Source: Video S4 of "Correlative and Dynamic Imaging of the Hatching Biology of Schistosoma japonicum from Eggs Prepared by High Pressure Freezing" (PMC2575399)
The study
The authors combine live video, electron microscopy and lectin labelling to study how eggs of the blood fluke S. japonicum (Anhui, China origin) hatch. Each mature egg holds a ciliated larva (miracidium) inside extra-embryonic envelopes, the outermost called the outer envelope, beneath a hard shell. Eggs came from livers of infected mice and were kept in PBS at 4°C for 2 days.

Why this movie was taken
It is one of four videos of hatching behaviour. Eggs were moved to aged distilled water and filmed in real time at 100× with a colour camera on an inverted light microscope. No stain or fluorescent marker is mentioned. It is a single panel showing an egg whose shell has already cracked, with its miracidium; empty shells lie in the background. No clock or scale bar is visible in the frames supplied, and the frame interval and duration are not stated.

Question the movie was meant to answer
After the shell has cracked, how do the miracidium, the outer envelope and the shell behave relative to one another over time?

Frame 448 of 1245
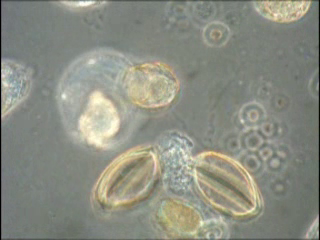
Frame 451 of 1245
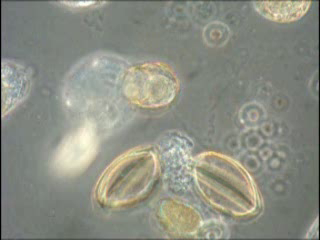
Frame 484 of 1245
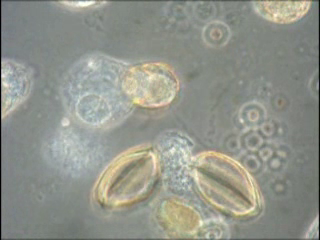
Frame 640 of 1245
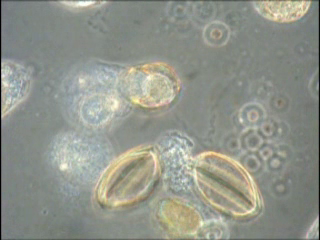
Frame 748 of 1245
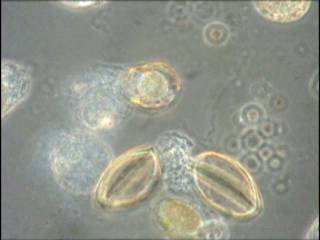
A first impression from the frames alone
The expelled vesicle is much wider than any isolated vesicle seen inside the sac before rupture. The outer vesicle is roughly three-quarters as wide as the sac, whereas the granular sphere seen in the sac at 436 is only about a quarter as wide. Nothing so large is obvious beside the larva just before the breach. A cloud appears at the exit by 462, a faint curved margin is seen beyond its granules by about 568-639, and a full margin is clear by 817. Inference: a large, soft, folded or nearly transparent compartment may have been squeezed out and rounded up, envelope membrane may have blebbed and sealed at the tear, or a smaller vesicle may have swelled quickly in dilute water. The partition-like line and rounded compartments at 28-71 support an existing compartment. The notes established later stability but did not explain this size mismatch.

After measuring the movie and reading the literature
Expelled bubble is probably an ordinary egg vacuole
The large bubble left outside one hatching blood-fluke egg is probably one of the big clear vacuoles already inside the hatching sac, since one other filmed egg held an equally large one before its larva escaped, but the bubble was not followed through the tear.

When a Schistosoma japonicum larva breaks out of its swollen sac in Video S4, a large clear vesicle is left just outside the tear. Is it new, or was it there but hard to see? Two decisive tests cannot be run: there is no membrane label and no optical sectioning, and the vesicle is never seen passing the tear. Everything about its origin is therefore inference from one event.

The vesicle is real: radius 30.5-32 px from frame 772 to the end, against 44.5 px for the sac just before rupture, a ratio of 0.71. The mismatch was overstated, because a compartment about 34 px across is in the sac as the larva leaves, and larger compartments, flattened between larva and wall, are visible earlier. None is a traced 63 px sphere.

Its late appearance is partly a matter of focus. A blurred cloud stands at the exit at once, and its texture sharpens more than threefold while neighbouring shells do not change. But this is not the whole story: the cloud also widens from 45 to 58 px between frames 460 and 481 before levelling off, and at 541 it is similar in width to the later ring but shifted and shorter. Early swelling, rounding up or spreading matrix could each do this.

Video S1 is the best comparison. A clear vesicle 61-64 px wide by eye lies in the outlined sac at frame 1526, and I followed it in sampled frames until the larva left at about 2326-2336. Its fitted radius is 33 px at 2101, before escape, and 30-31.5 px afterwards. Fits at 1526 itself were unreliable, and that sac is larger, so the relative size is less than in S4. S1's vesicle was not expelled through a tear. Thus 1 of 3 other movies shows such a vesicle before escape; S2 and S3 end too early to test escape.

The source paper, the nearest one I opened, already reports that large lacunal vacuoles swell with the envelope and go on expanding after escape, labels them in Fig 1C-D and shows them by electron microscopy. I viewed all seven figures; none shows the expulsion. Searches found nothing closer.

I read it as a pre-existing vacuole carried out with the larva (about 72%), with early swelling (15%) and a membrane bleb (10%) still open. What remains new is a descriptive detail in one egg.

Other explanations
1. Rapid swelling of a smaller vesicle after expulsion (about 15% as the main cause). For: cloud widens about 25-30% at 460-481; the paper reports vacuoles still expanding after escape. Against: cloud width flat 481-541 and ring growth only about 3% from 772 to 1234. The widening may instead be spreading matrix. Vesicle size from 451 to 771 is not measured.
2. Bleb of envelope or inner membrane sealing around extruded matrix at the tear (about 10%). For: granular cloud precedes a clear margin, some granules lie outside the ring, and cloud and ring do not coincide exactly. Against: S1 has an equal vesicle before escape. No membrane label: untested.
3. Object drifting in from elsewhere (about 2%): the cloud starts at the breach within one kept frame, but the ring itself is first clear much later.
4. Artefact (about 1% for the ring): it is stable for about 470 frames. Local focus does explain part of its late appearance.

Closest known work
PMC2575399 (opened; the source): same species and preparation, reports large vacuoles that swell with the sac and persist and expand after escape. Left as new: only that one such vesicle ended outside the tear in one egg. PMC7542450 (opened by keyword; S. japonicum miracidium staining): returned passages concern stool hatching, nothing on vacuole behaviour. PMC4723143, PMC3932163, PMC7184058 (not opened; search openings only): miracidial proteome or digenean ultrastructure. Four searches gave nothing closer; older work on viscous cushions cited by the source was not available to read.

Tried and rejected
A first ring fit allowing radii to 18 px locked onto granules and small vesicles; replaced by a 24-42 px fit with background controls. Fits before 772 did not clear the control and were dropped. Thresholded cloud area was contaminated by the passing larva and brightness changes; replaced by half-maximum widths, whose upper edge is clipped at y = 134 in early frames and which sit on a brightness profile, not a membrane. The radial kymograph shows drifting bands before about 760, so early margins are weak evidence. S1 fits with the larva overlapping were inconsistent (r 39.5 at 1841, 22.5 or 35 at 1536, 28.5 or 32.5 at 2046, 19.5 at 2356) and were discarded; the S1 sac fit at 1536 was also wrong. I dropped my earlier statement that there was no sign of swelling and that the cloud nearly filled the circle by 541: a check supports it only partly. Frame rate could not be established, so no times in seconds.

